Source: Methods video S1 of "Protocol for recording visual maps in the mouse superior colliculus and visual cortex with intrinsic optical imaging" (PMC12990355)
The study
A protocol for mapping visual responses in anaesthetised, head-fixed mice (C57BL/6J listed) from small changes in reflected light linked to blood volume and oxygenation, using periodic stimuli and Fourier analysis. For the superior colliculus (SC), the overlying cortex is removed and the surface covered with agarose and a coverslip.

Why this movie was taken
It displays the signal over one stimulus cycle, after pre-filtering and before the Fourier step. Left, "Visual Stimulus": a white bar (2° wide) sweeping down a black screen over 8 s, drawn in polar visual coordinates, so it looks curved; the screen faces the contralateral eye. Right, "Hemodynamic Response": intrinsic signal from the SC, no dye or indicator, recorded under red light (700 nm in the protocol). Grey scale runs from -5 (black) to +5 (white) × 10^-4; which sign means activation is not stated. 80 frames, 10 per second; no clock or scale bar. Acquisition was about 10.5 µm per pixel; the movie's scale is not given.

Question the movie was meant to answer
How does the intrinsic signal across the SC vary in space and time during one sweep of the bar?

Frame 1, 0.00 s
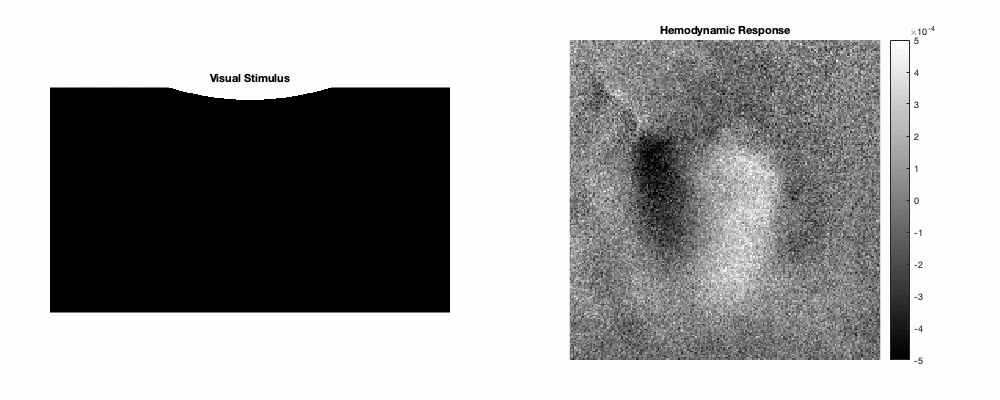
The superficial superior colliculus receives retinal axons, mostly from the contralateral eye, in an orderly map. In other mouse work, upper visual field maps medially and lower field laterally, so a horizontal bar should drive a strip of neurons running roughly rostrocaudally, and a descending bar should shift that strip across the map. Firing neurons, with their synapses and glia, consume oxygen and dilate local vessels. At 700 nm, deoxyhaemoglobin absorbs far more than oxyhaemoglobin, so reflectance follows oxygenation and blood volume, lagging the spikes by a second or more. The experiment asks whether this slow vascular signal keeps the order of the neural map.

The colliculus is not at rest as the sweep begins. The bar is only entering the top of the screen, yet two elongated neighbouring territories already have opposite signals: a narrow negative band, and a broader positive one beside it. Blood could hardly respond this strongly to a bar that has just appeared, so the pattern is probably carried over from the preceding sweep of the periodic stimulus, with the two strips at different phases of their response. Which sign marks activation cannot be told yet. The surrounding tissue stays near zero, apart from a thin positive streak leading to the negative band, perhaps a surface vessel, and a faint negative patch beyond the far side of the positive territory, separated from it by a thin neutral gap.

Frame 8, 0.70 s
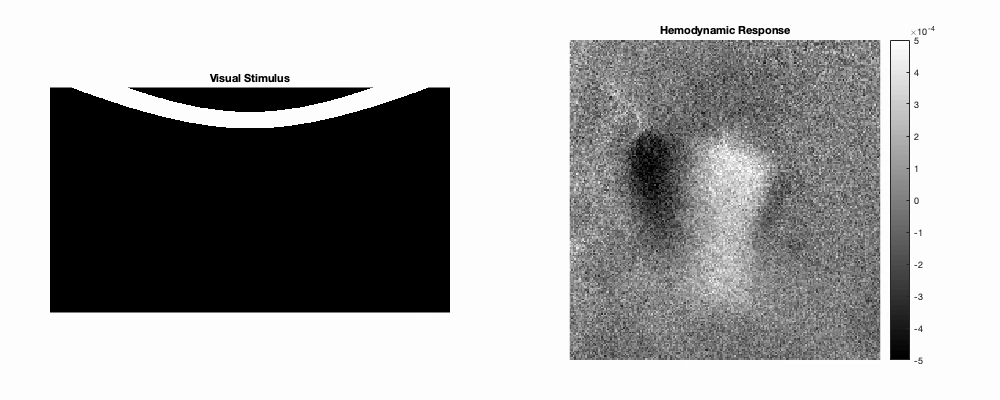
The two vascular strips are not simply fading in place: both drift the same way across the collicular map, the negative band leading and the positive one trailing. The positive territory brightens in its core near the vessel-like streak and withdraws along its far edge, most clearly in the middle and in the half farther from the streak, while its other side creeps toward the negative band. The negative band edges outward, its signal fading at one end and concentrating at the other. This shared, gradual movement supports a wave left by the previous sweep, in which neighbouring neurons were driven in sequence and their local blood responses still follow in that order.

Sites between the two strips pass from negative to positive. If the scale is reflectance change, that could be deoxygenation followed by oxygen-rich inflow, although the periodic pre-filtering could also create opposite phases. Sites at the vacated edge pass the other way, from positive to negative, and now form a faint negative rim. The middle of that edge starts falling as the bar enters and crosses zero after only about 0.3 s. It is therefore locked to the new bar in time, yet fast for blood, so an undershoot, filtering or a timing offset could contribute; it is too soon to say.

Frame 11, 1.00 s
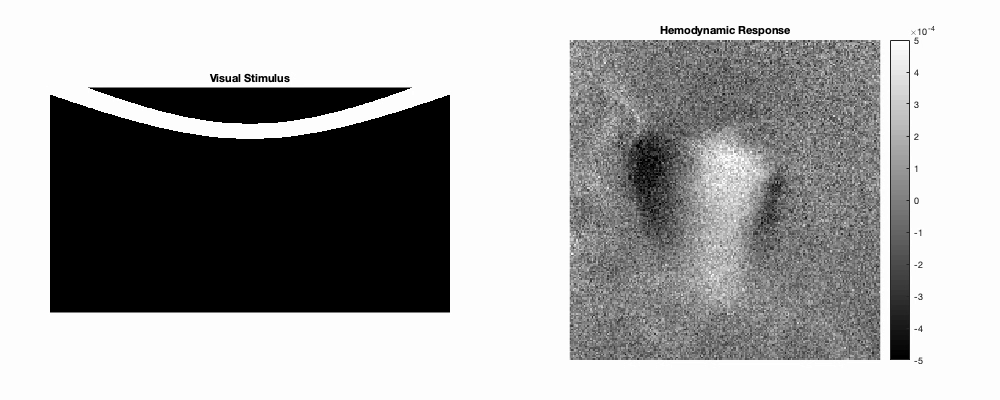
A second negative strip is now establishing itself on the side of the map that the positive territory is leaving. The faint rim of the last note has deepened steadily into a distinct narrow band, strongest along the middle stretch of that edge. The older negative band on the opposite side persists but loosens a little, and the positive territory between them keeps drifting slowly toward it, losing tissue behind and gaining a little ahead.

This makes an early response to the new bar more likely. If this edge represents the upper visual field (probably medial), its neurons are the first ones the bar reaches. In mouse visual cortex under red light, reflectance falls near the preferred bar position after a short haemodynamic delay (PMC8826313), so the sign is plausible. A rise in deoxyhaemoglobin is the usual explanation, although recordings in monkey visual cortex attribute the earliest dip mainly to blood volume (PMC10248142). If this reading holds, the colliculus carries the end of one sweep's response and the start of the next together. An undershoot after the positive phase, or the filtering, remains possible; a true new response should grow as strong as the older band and advance with the bar.

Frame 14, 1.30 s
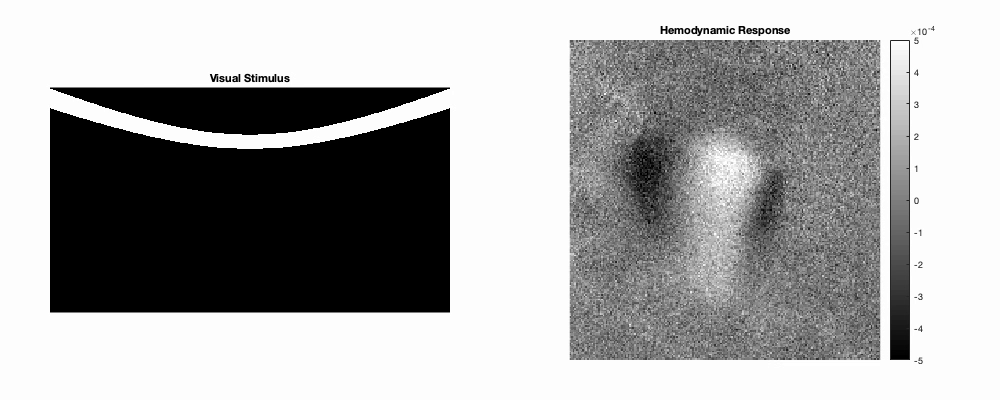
The new negative strip is gaining tissue from the positive territory. Over these 0.3 s it deepens and widens inward, while its outer edge stays put, so more sites are joining the response than leaving it. The positive territory gives up that margin. The older negative band thins and loosens at the end farther from the vessel-like streak, but its core remains the stronger of the two.

Inward growth in the direction the earlier wave moved is what successive recruitment by a descending bar would produce, with each neighbouring row of neurons raising local deoxyhaemoglobin in turn. This strengthens the new-response reading, but does not rule out an undershoot, which would follow the retreating positive phase in the same order. The strip is still short compared with the positive territory. Perhaps only neurons at middle azimuths have responded so far, since the ends of the bar have only just fully entered the screen.

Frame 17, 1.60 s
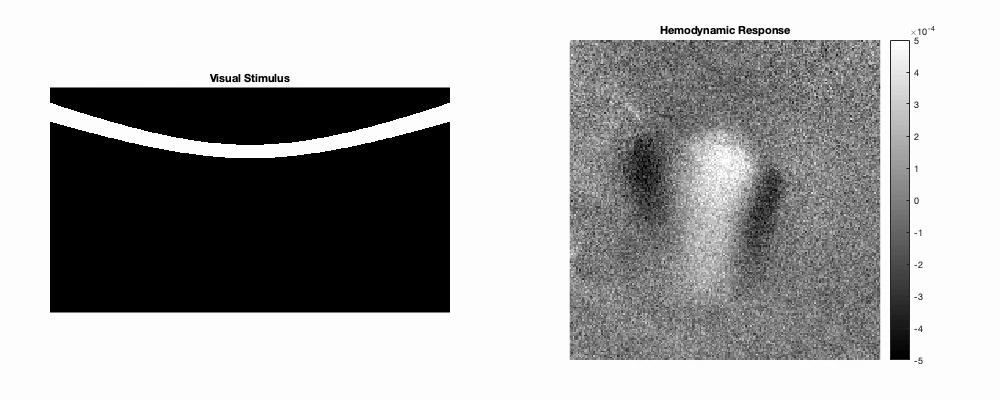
The response along the new edge is recruiting tissue lengthwise as well as deepening. Over 0.3 s the young negative strip extends toward both ends of the edge, somewhat more visibly toward the end farther from the vessel-like streak, and takes a little more of the positive territory's margin, until its depth approaches that of the older band. The older band narrows as its inner side and far end recover toward zero, so those sites are probably regaining oxygenated blood.

A strip that strengthens and lengthens while the older band fades fits a new response, with deoxyhaemoglobin rising in a row of neurons that share one elevation. An undershoot or filtering could still contribute. The bar's curve is one elevation drawn on a flat screen, so the highest elevations are shown only to middle azimuths and the sides are first stimulated later. The edge follows that order: its middle turned negative about 0.3 s after the bar appeared and its two ends about a second later, close to the 0.9-1.3 s the bar's ends took to enter the screen. This supports my middle-azimuth explanation, although uneven vascular delay or exposure may also shape the strip.

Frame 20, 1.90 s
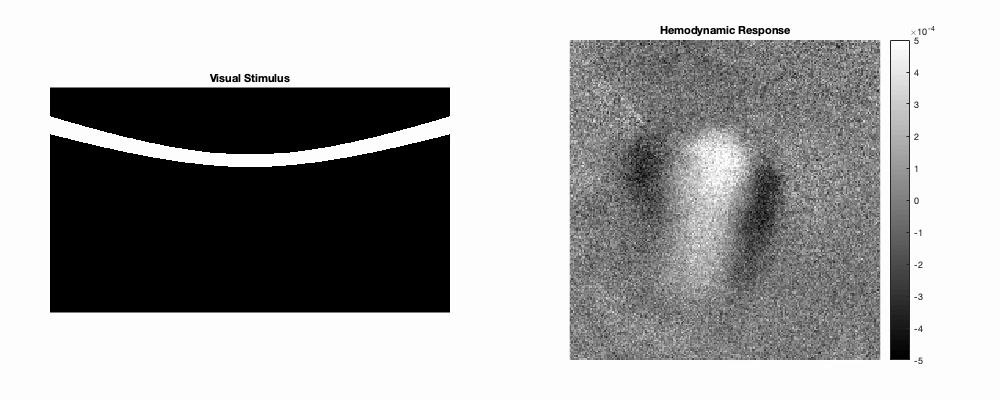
The balance between the two sweeps has now tipped: the new negative strip is at least as strong as the older band, meeting the first test set at 1.00 s. Over 0.3 s it deepens, widens inward and lengthens along the positive territory's flank. Its outer edge barely moves, so the earliest-driven tissue has not yet recovered and the strip is still recruiting rather than travelling as a whole.

The older band shrinks to a weaker remnant nearest the vessel-like streak. If it marks neurons driven late in the previous sweep, its fading nearly 2 s after that sweep ended suits a brief rise in deoxyhaemoglobin now being washed out by fresh arterial blood. The positive territory shifts toward it along its whole length, losing a similar width behind, as a delayed oxygen-rich inflow would. If so, the remnant's tissue should turn positive next. An undershoot of the previous response, or the filtering, could still contribute to the new strip.

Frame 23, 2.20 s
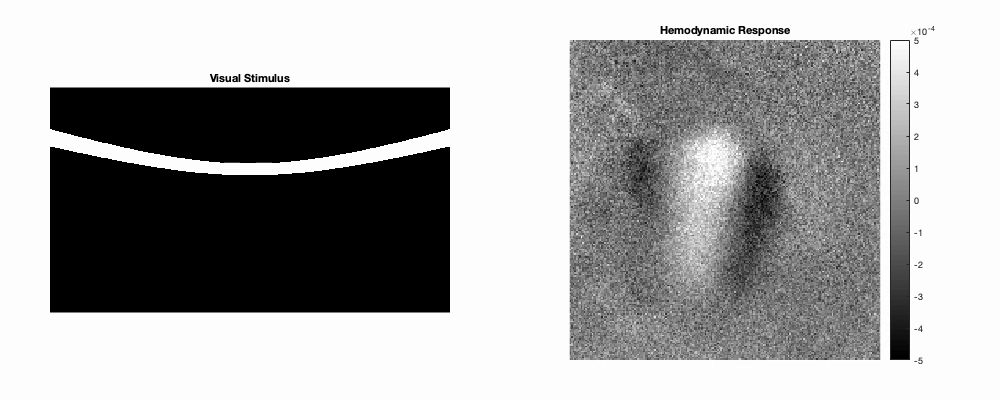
The newly driven strip continues to take tissue from the positive territory, and now does so along most of their shared border. Over 0.3 s the negative strip broadens inward, deepens at both ends, lengthens a little more at the far end, and also reaches up beside the positive core at the end nearer the vessel-like streak. Both ends are thus catching up with the middle, which was driven first, as expected if side azimuths meet the bar only once its ends are on the screen.

The strip's outer edge still holds, so deoxyhaemoglobin probably remains high where the bar was seen first while later rows join. A vascular response lasting seconds would overlap in this way even if each row of neurons fired only briefly.

The positive territory moves more than it narrows: it gains almost as much on its leading side as it loses behind. The older remnant thins further but its core stays negative, so its predicted turn to positive has so far begun only at its inner margin. An undershoot or filtering effect is still not excluded.

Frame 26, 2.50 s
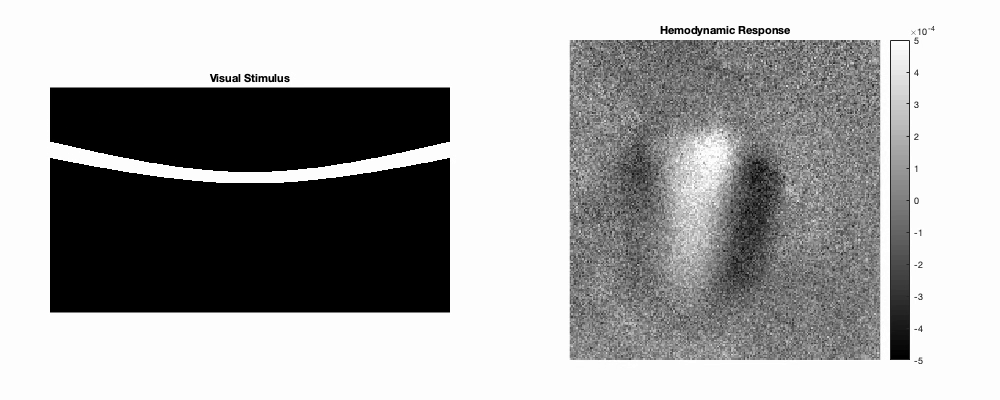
The positive phase continues to travel across the collicular map at its earlier pace: it loses tissue to the new negative strip on one side and gains it on the other. The gain is clearest beside the older remnant, which fades further as its inner flank moves through zero to weakly positive. This begins to meet the prediction made at 1.90 s, although the remnant's core is still negative. Oxygen-rich blood reaching the rows driven late in the previous sweep would produce this order, as would a filtered periodic signal.

The new strip deepens at both ends while its middle holds, and is now more nearly even along its length. Neurons at one elevation therefore seem to share a similar oxygenation phase once the side azimuths have joined, which needs no unusual vascular delay at one end. Its inner edge advances while its outer edge still holds in place. The signal just inside that edge has begun to lighten, most clearly in the middle, so the earliest-driven tissue may be starting to recover. An undershoot remains possible.

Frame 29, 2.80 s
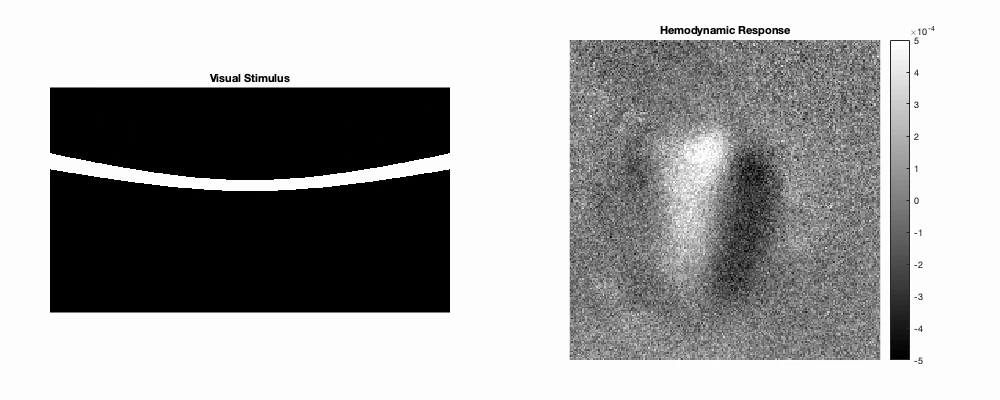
The new response is beginning to move as a wave as well as grow. The negative strip takes another margin of the positive territory along almost the whole shared border, most strongly at the end nearer the vessel-like streak, where its front cuts into the brightest positive tissue. Its outer flank lightens and recedes slightly, so the earliest-driven rows are probably starting to recover while later rows are still deoxygenating. This begins to meet the second test from 1.00 s, advance with the bar.

A faint, patchy positive fringe lies beyond the flank's middle, but in tissue that has not darkened in this sweep and that was faintly negative at 0 s. It therefore cannot be counted as the first rows refilling with oxygen-rich blood; it looks more like a weak surround swinging opposite to the edge.

The positive territory narrows and weakens in its far half, while its strong core shifts toward the older remnant. The remnant is now only a faint patch near the streak, so the tissue driven last in the previous sweep has almost returned to zero without yet turning clearly positive. A filtered periodic signal would also give this order.

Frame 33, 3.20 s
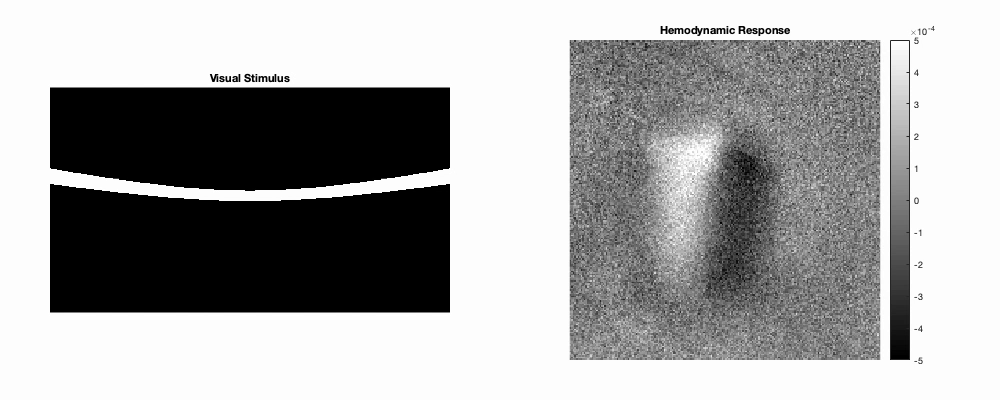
The response now travels as a pair of neighbouring bands, each gaining tissue on its leading side and giving it up behind. Over 0.4 s the negative strip takes another margin of the positive territory while its outer flank lightens and recedes a little further, so the earliest-driven rows are probably recovering as later rows deoxygenate. This strengthens the second test from 1.00 s, advance with the bar. The faint positive fringe lies outside those rows, so it says nothing about their oxygen-rich inflow.

The positive territory spreads most near the vessel-like streak, where it turns the older remnant's inner margin positive and ends in a broad, blunt front. The remnant's dark core has disappeared into near-zero tissue, so the 1.90 s prediction is met only partly.

The two bands are now nearly parallel and similar in total strength, the positive one stronger near the streak and the negative one stronger in the far half. That balance suits periodic filtering: zero may mean the cycle average, not resting tissue, so "positive" need not mean oxygenation above rest.

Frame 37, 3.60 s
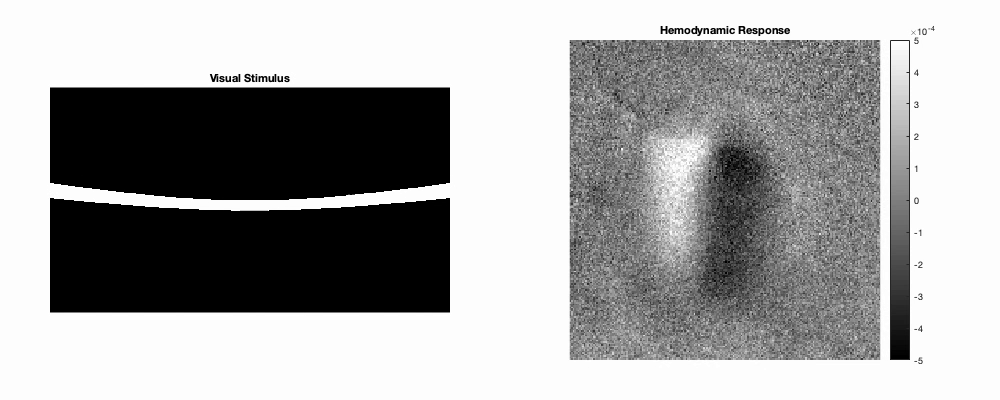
Both phases keep crossing the collicular map, with the negative wave gaining on the positive one. Over 0.4 s the negative strip takes another margin along the shared border, and its outer flank fades further, so it now moves more than it widens. This supports the second test, as successive rows of neurons would deoxygenate their blood while earlier rows recover.

The positive territory's leading edge still advances in the half nearer the vessel-like streak and in the middle, at nearly the pace of its retreating rear, so late-driven rows there are probably still gaining oxygen-rich blood. In the half farther from the streak that edge almost stands still while the rear is overtaken, so the tapered end shortens and weakens. The far end of the driven tissue may simply stop sooner on this side, either because the screen stimulates less of it or because exposure is limited.

The streak, positive when the sweep began, now looks weakly negative. If it is a vein, it could be carrying deoxygenated blood away from active tissue, but a change in calibre or slight vessel movement could do the same. An undershoot or filtering still cannot be excluded.

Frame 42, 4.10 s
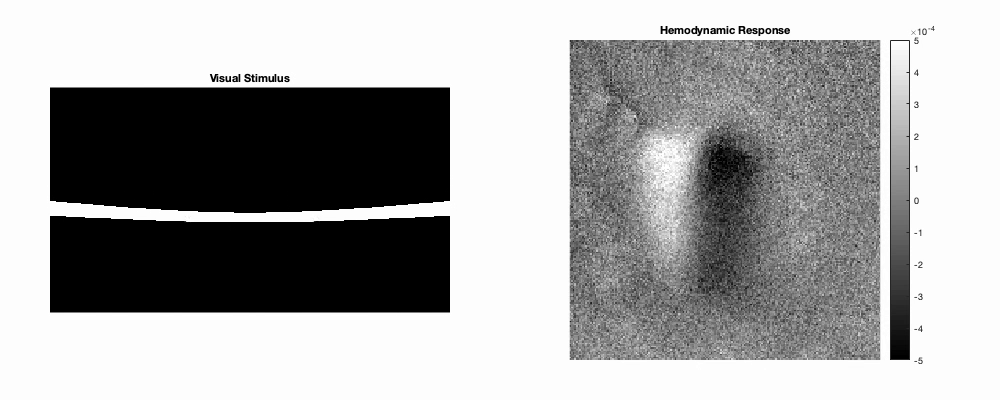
The response continues across the collicular map as a pair of bands. Over 0.5 s the positive territory gains tissue along its leading side, mainly near the vessel-like streak and in the middle, while the negative strip takes its rear margin, so its width there changes little. Rows assigned to late in the previous sweep are probably still receiving oxygen-rich blood as the next rows behind them deoxygenate.

The negative strip also gives up tissue on its outer flank. It weakens slightly in the half farther from the streak, while its core near the streak deepens. The far half is not slower to recover; its response may simply be weaker or briefer. The vacated tissue is mostly near zero, without clear positive inflow.

The streak keeps turning more negative along its length, with only a faint light edge beside it. Its slow, one-way change since the start of the sweep, when it was positive, suggests that it follows the stimulus cycle. Draining blood with changing oxygenation or a change in calibre would fit, and slow movement is not excluded. Filtering or an undershoot still fits the band sequence.

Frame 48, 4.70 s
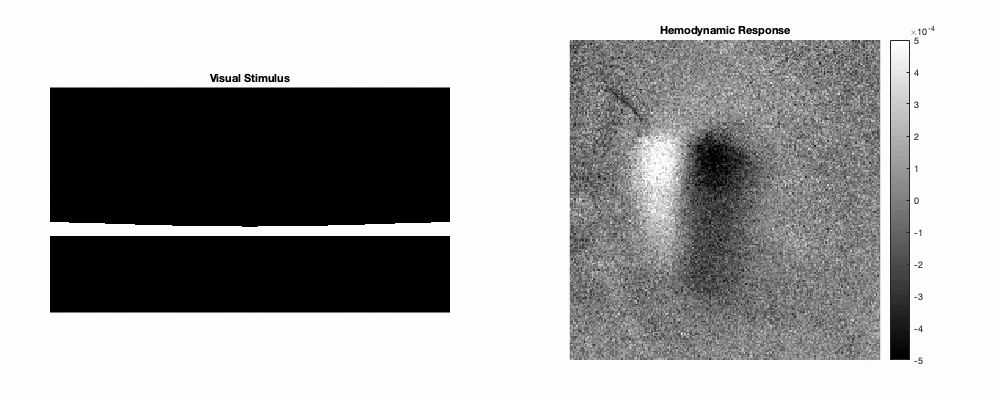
The wave continues across the collicular map, and its two phases now advance unequally. Over 0.6 s the negative strip takes tissue from the positive territory faster than that territory gains ahead, so the oxygen-rich phase narrows and its tapered end shortens. The negative strip's outer flank recedes too, as expected if neurons are recruited in sequence while earlier rows recover, though an undershoot or filtering could still contribute.

Both phases are strongest toward the vessel-like streak. This points to larger blood modulation there, perhaps from stronger visual drive, denser vessels or better exposure, rather than to timing alone.

The bar has almost straightened, so it is probably nearing eye level, where a line of equal elevation is flat on the screen. Vascular delay means the tissue now darkening was probably driven from higher elevations.

The streak is now clearly dark along its length, the opposite of its state at 0 s, and it reached this smoothly rather than by flickering. A vessel whose oxygenation or calibre follows the repeated sweeps would do this; the movie does not show which, or whether it is an artery or a vein.

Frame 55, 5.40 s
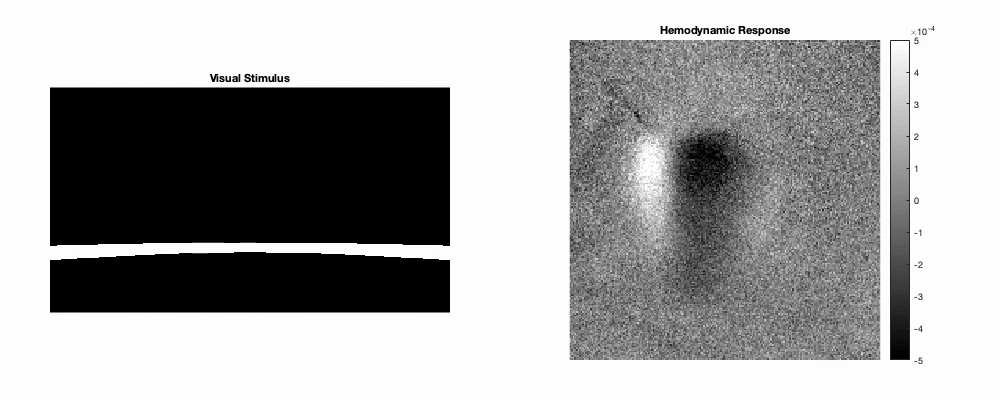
The tissue that darkened first is now turning positive, so oxygen-rich blood is probably reaching the rows driven early in this sweep. A faint but broadening positive band lies along the middle of the negative strip's trailing flank; unlike the patchy fringe noted at 2.80 s, it lies within tissue that had darkened. It repeats the negative-then-positive order seen at the leading side. However, it follows the negative onset there by about 4 s, half the stimulus cycle, so filtering to the sweep frequency could set that delay as much as the vessels do.

The negative strip keeps taking the rear of the older positive territory, whose leading edge barely moves, so that territory narrows and shortens. Near the vessel-like streak the strip widens as it advances; its far half weakens, again suggesting smaller or briefer blood modulation there.

The bar's curve has reversed, so it has passed eye level and now stimulates the lower field. Vascular lag would leave the corresponding shift in the tissue still to come.

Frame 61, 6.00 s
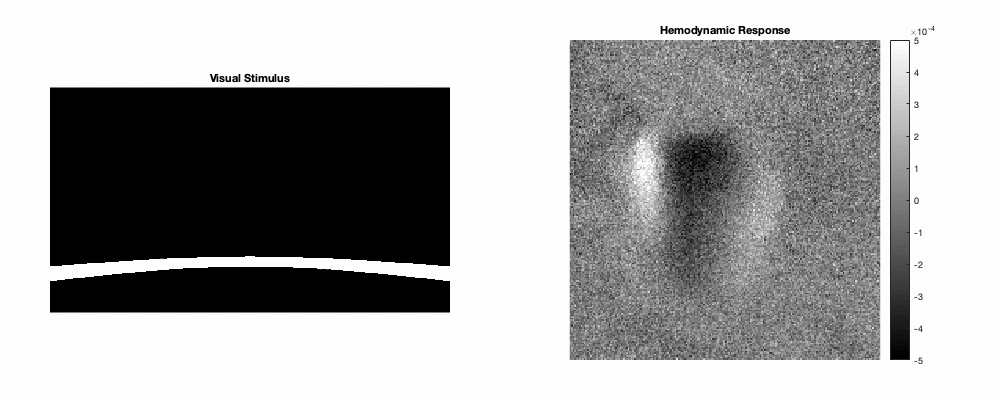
The recovery behind the wave is now a distinct band of its own. Over 0.6 s the rows driven early in this sweep turn more positive, and the positive band lengthens along the negative strip's trailing flank toward the end farther from the vessel-like streak. The negative strip moves forward while its core lightens, and the older positive territory narrows, shortens and dims into a remnant.

The sequence closely resembles the 1.30-1.90 s pattern with its signs reversed: a band growing at the early edge, strongest midway, while an opposite phase holds the centre and a matching remnant fades opposite. Such near inversion half a cycle later suggests that the periodic component dominates, whether through filtering or slow, overlapping blood responses. The new positive band may therefore be only a swing above the cycle average, not oxygen-rich inflow.

This band is not strongest beside the streak, so the vascular or exposure advantage suggested at 4.70 s does not apply equally to all rows.

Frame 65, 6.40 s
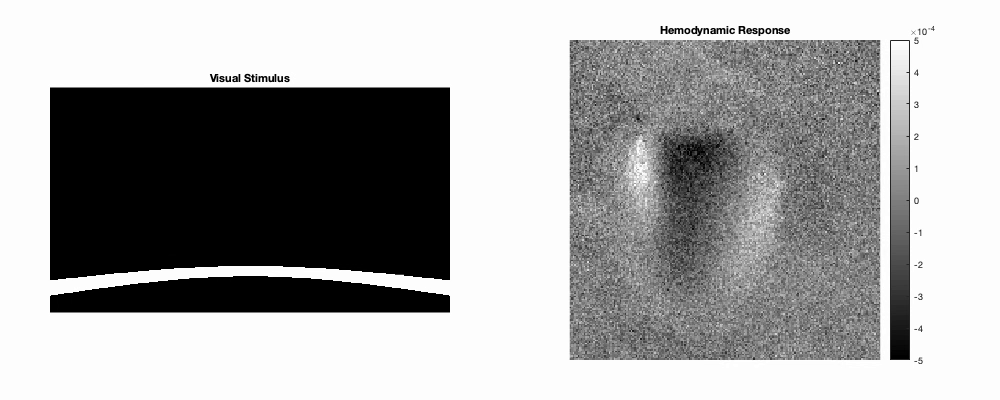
The recovery of the early-driven rows is spreading along and across the collicular map, but it lags what a simple sign reversal would predict. Over 0.4 s the new positive band brightens, lengthens toward the end farther from the vessel-like streak and takes the negative strip's trailing margin, so more rows are probably exchanging deoxyhaemoglobin for oxygenated blood. The negative strip narrows most in its far half and becomes wedge-shaped, while staying dark near the streak.

The older positive remnant narrows and dims at its leading side, yet its core still outshines the new band. Half a cycle earlier, the new negative strip had already overtaken its older counterpart. A pure sweep-frequency oscillation would invert exactly, so my 6.00 s comparison was too strong. The blood response probably keeps some waveform of its own, perhaps a quicker dip and slower or weaker recovery in the early-driven rows, though filtering could still shape it. If the sequence continues, the remnant's tissue should turn negative next.

